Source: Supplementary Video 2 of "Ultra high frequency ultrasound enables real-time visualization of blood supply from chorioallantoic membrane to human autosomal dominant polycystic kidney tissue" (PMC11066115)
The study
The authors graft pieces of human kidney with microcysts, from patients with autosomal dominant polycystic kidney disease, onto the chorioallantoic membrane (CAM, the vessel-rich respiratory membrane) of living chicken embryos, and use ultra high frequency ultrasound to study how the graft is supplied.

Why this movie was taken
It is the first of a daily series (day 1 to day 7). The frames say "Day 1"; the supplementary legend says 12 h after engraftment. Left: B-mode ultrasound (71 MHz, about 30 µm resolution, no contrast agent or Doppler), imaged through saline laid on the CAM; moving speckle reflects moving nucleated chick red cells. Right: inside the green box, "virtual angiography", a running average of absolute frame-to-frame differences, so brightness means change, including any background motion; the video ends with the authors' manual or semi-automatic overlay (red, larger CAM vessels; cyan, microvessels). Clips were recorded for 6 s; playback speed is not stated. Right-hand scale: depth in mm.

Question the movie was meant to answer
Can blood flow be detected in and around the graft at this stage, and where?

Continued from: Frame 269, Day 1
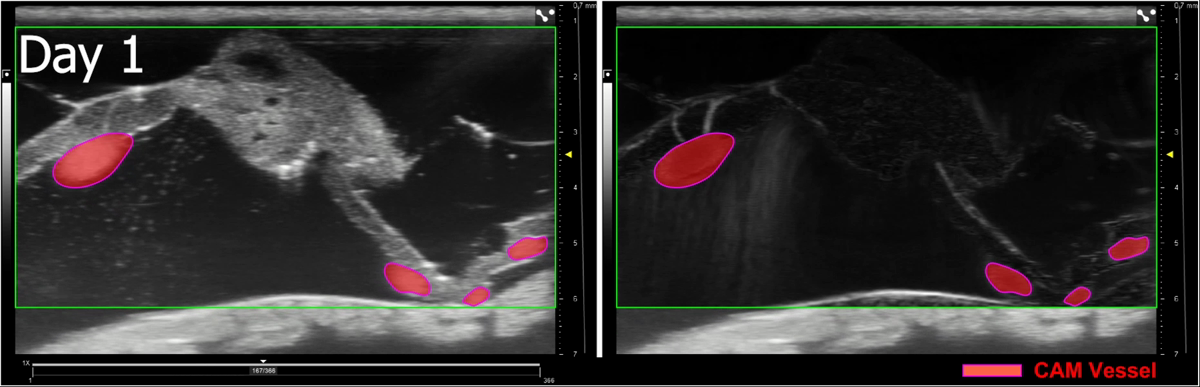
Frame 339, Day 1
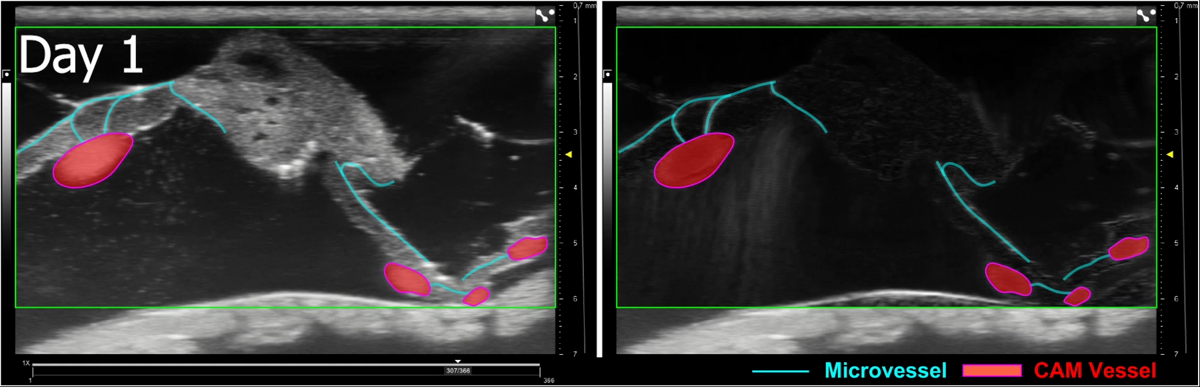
The authors' new microvessel labels trace a connected route for chick blood from the conduits to the graft's border. They join the big CAM vessel, through its two branches, to a vessel along the membrane's outer surface that continues beneath the graft for about a millimetre. This fits the host trace I suspected there, although the labels and my reading rest on the same images.

On the opposite side, the marked vessel follows the outer membrane and a loop hooks along the underside of the graft's overhanging lobe. With the labels briefly off, the membrane trace is clear but the loop is faint. Only its outer bend changes as fast as flowing blood; the rest changes slowly enough to be edge motion. No label enters the graft's core. Host blood therefore probably reaches the contact zone, leaving the interior to diffusion.

Over about 140 counter frames (roughly 2.3 s if the full count spans 6 s), the deep tissue resumes its beat: a weak pulse, then six even ones of about 0.07 mm at the earlier interval, on a level only about 0.02 mm higher than before its jolt. Particles thin out below the large vessel, probably carried deeper or out of plane, but stay plentiful beside the graft.

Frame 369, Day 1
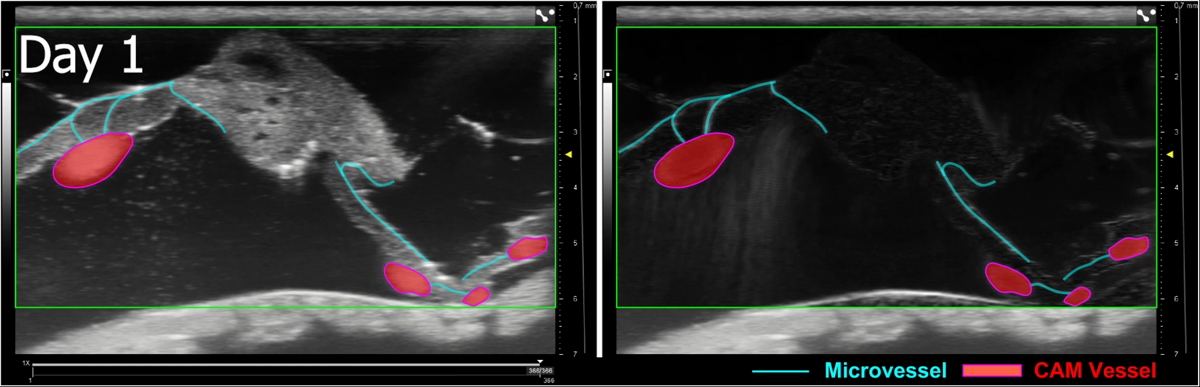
Chick blood reaches the graft's border without visibly entering its core as the clip ends, about 60 counter frames on (roughly 1 s if the full count spans 6 s). The map is still its finished average. With the microvessel labels briefly removed, the large vessel's two branches and the opposite membrane trace are clear on it. The trace beneath the graft is fainter, though its echoes in the recording change as fast as flowing blood; the loop under the overhanging lobe is hard to separate from the graft's edge along most of its length. Supply at actual contact is therefore probable, but less certain than the CAM circulation around it.

The tissue beneath the allantoic space alternately sinks and rises by about 0.07 mm, completing roughly three even cycles of a third of a second, with no faster rhythm between them. That again favours a transmitted heartbeat.

At 12 h, then, host flow is detectable around the graft, while its microcyst-like holes stay dark. The interior probably depends on diffusion; this clip cannot show whether host vessels later invade or join it.

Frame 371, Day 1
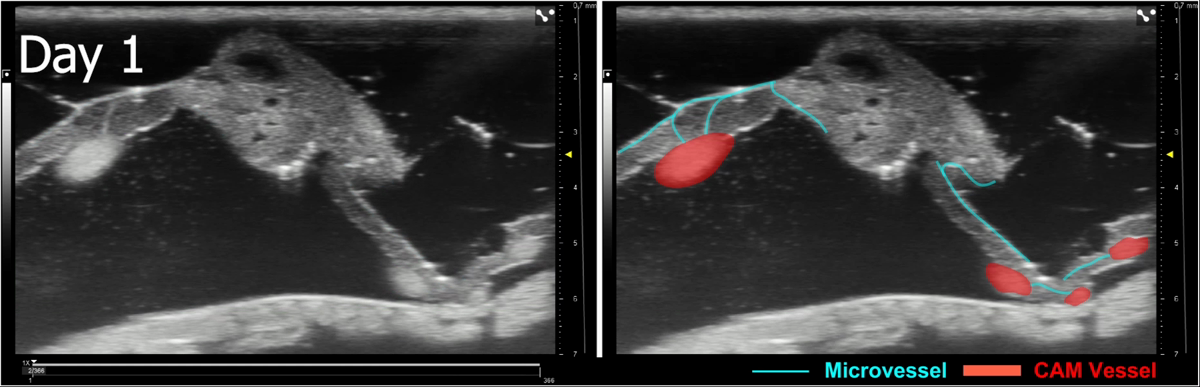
The circulation has not changed: the clip has restarted (counter 2 of 366), so the lower deep tissue and the returned debris beside the graft are the recording's starting state, not new events. The authors' vessel labels now lie on the anatomical image, still skirting the graft's core and microcyst-like holes.

The unlabelled copy lets anatomy test the routes. At least one branch rising from the large CAM vessel is itself a thin echogenic band, as a vessel filled with nucleated red cells should be, so it is well supported. The microvessel at the graft's margin has no such distinct band. It lies just inside the underside of the echogenic tissue, where no clear boundary separates CAM from kidney, so my placing it in the host membrane beneath the graft remains probable, not shown. The loop follows the overhanging lobe's edge, so a surface vessel or edge motion could explain it.

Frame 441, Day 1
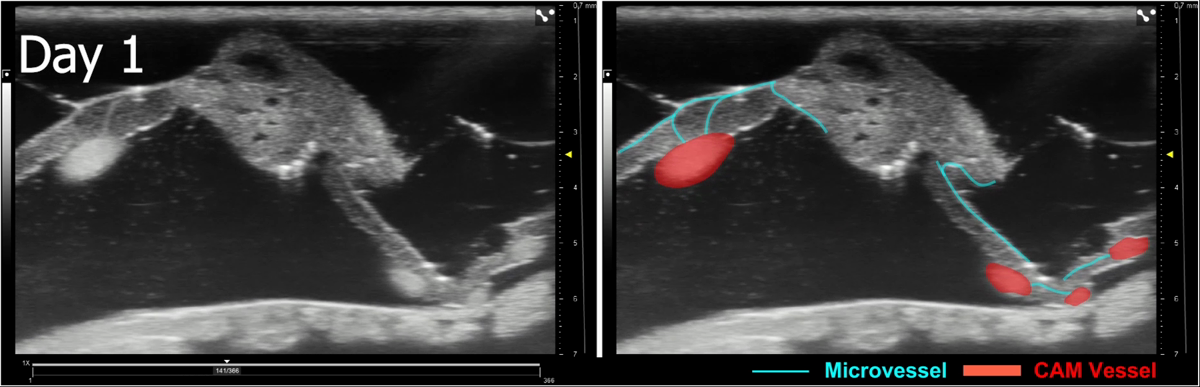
The embryo-side tissue beats steadily and then falls away beneath the CAM, while the graft and its host membrane hold still. Over 139 counter frames (about 2.3 s if the full count spans 6 s), the deep surface makes six even pulses of about 0.07 mm, a third of a second apart. The next rise is all but lost, and in the last quarter of a second the surface slides to about 0.1 mm below its starting level. That larger drop more likely includes embryonic or amniotic movement than heartbeat alone. The recording is replaying, so this is no independent evidence of rhythm.

The nearby CAM vessel, the largest on that side, scarcely moves, and the gap below it widens. It is therefore not tightly tied to the deep tissue here, which helps explain why the embryo's motion barely reaches the graft.

Particles first gather below the large vessel and then thin out, and debris clears beside the graft, probably by drifting deeper or out of plane. The fixed labels add no flow evidence; the graft's microcyst-like holes stay dark and unchanged.

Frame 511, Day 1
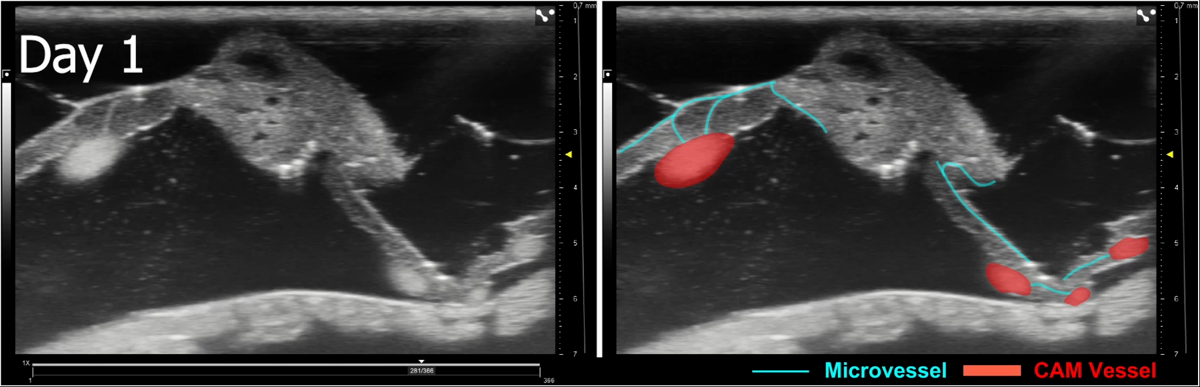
The embryo-side tissue jerks toward the CAM and at once falls back, then resumes its beat, while the graft and its host membrane hold still. The deep surface starts about 0.1 mm below its usual level, rises by roughly 0.19 mm in a quarter of a second, and has returned to its usual level about 0.2 s later (if 366 frames span 6 s). A weak pulse and then even ones of about 0.07 mm follow, a third of a second apart, on a level only about 0.02 mm higher. So brief a dip and rebound is probably an embryonic or amniotic movement, with the heartbeat continuing through it. The movement stirs but does not reposition the tissue.

As the tissue rises, particles multiply below the large vessel, are swept away from the graft, and a small cluster appears under it. Those below the vessel thin out within about a second, while particles beside the graft stay plentiful. This replays the larger rise seen earlier and is not a second event.

The fixed labels add no flow evidence, and the graft's microcyst-like holes stay dark.

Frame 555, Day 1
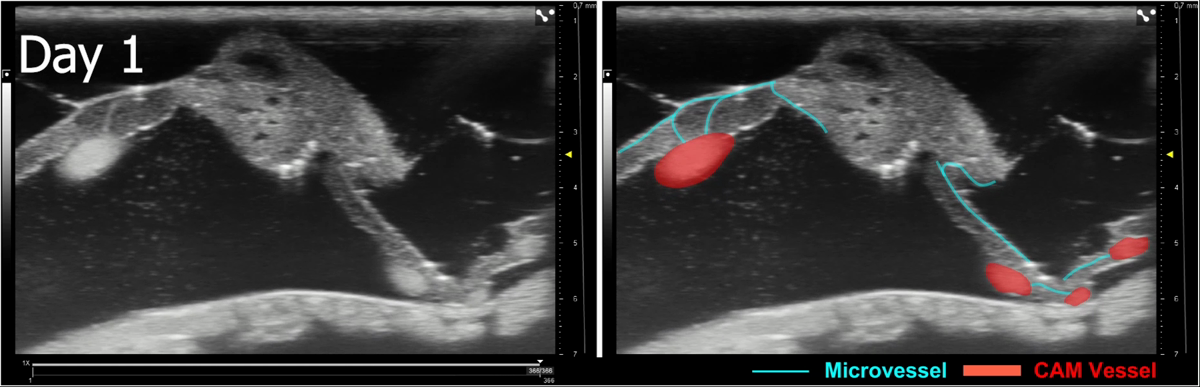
The embryo-side tissue pulses gently beneath the CAM as the replay ends, without visibly moving the graft. Over 85 counter frames (about 1.4 s if 366 frames span 6 s), its surface sinks and rises by roughly 0.07 mm four times, the peaks a third of a second apart, and finishes near its starting height. The even rate, about 175 per minute on that timing, makes a transmitted heartbeat the likely cause. It runs as it did before the jolt, on almost the same resting level.

Particles below the large CAM vessel keep sinking at about 1 mm/s without a surge and without reversing with the pulses, so the heartbeat does little to drive them.

The graft's microcyst-like holes stay dark. The fixed labels add no flow evidence, so the day-1 conclusion stands: host blood is detectable around the graft but not in its core, where very slow or narrow flow could still be missed.

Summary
The human kidney graft rests on the chick's CAM about 12 h after transfer, and host blood circulates around it. The 6 s recording plays three times (frames 1–185, 186–370, 371–555). By frame 16 (about 0.5 s if 366 counter frames span 6 s) the motion map shows change throughout the large CAM vessels. Two narrow branches link the largest to the membrane's outer surface, and traces run to the graft's underside and along the opposite membrane. The vessels keep changing to frame 185. After that the map is a still picture, so later frames add labels, not flow evidence: large vessels from frame 186, microvessels from frame 276.

The graft's microcyst-like holes stay dark and its faint, unstructured change is mostly trembling with the beat, so its interior probably depends on diffusion. Beneath the allantoic space, embryo-side tissue pulses evenly, probably a transmitted heartbeat, with one brief dip and rebound at frames 65–85. Particles sink through the fluid. The graft moves by only about 0.01 mm with these movements.

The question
The movie answers partly. Flow is detected clearly in the CAM around the graft: whole vessel interiors, branches and the opposite membrane trace change from frame 16 to 185. It is detected probably at the graft's border: a trace just inside the underside changes about twice as strongly as the neighbouring edge and is scrambled from frame to frame, like blood. Whether it lies in CAM or kidney is unclear. The loop under the overhanging lobe is doubtful except at its outer bend, because edge motion could explain the rest. No distinct perfused channel appears in the core. In the authors' day-3 clip the same kind of frame differencing shows thin vessels within tissue, so vessels that size could have been seen here; slow, very narrow or out-of-plane flow could still be missed. The first map is blank only because nothing had accumulated, and the labels rest on the same images.

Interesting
1. Embryo-side tissue pulses by about 0.07 mm every 0.35 s, about 175 per minute, below the 206–231 reported for closed eggs in the second half of incubation (PMC6891743). Cooling or the assumed timing could explain this. The rhythm is certain, its cardiac origin probable; ECG or Doppler with known timing would test it. The graft follows by only about 0.01 mm, so allantoic fluid may buffer it.

2. One movement lowers the deep tissue by 0.1 mm, raises it by 0.19 mm within a quarter of a second and lets it settle again, sweeping particles sideways. Otherwise they move steadily deeper at about 0.6–1.7 mm/s, fastest beside the graft. Embryonic movement probably stirs allantoic contents, possibly urate; the steady drift could be beam push. Confidence is moderate for stirring, low for identity and drift. Lower acoustic power and fluid sampling under polarised light would test this.

3. The largest vessel changes more at its edge than its centre, with a dark crescent on its deep side. The deep edge changes partly with the beat, so wall pulsation contributes; red-cell shear or compressed strong echoes may add to it. Doppler profiles, lower gain and imaging after cardiac arrest would separate these.

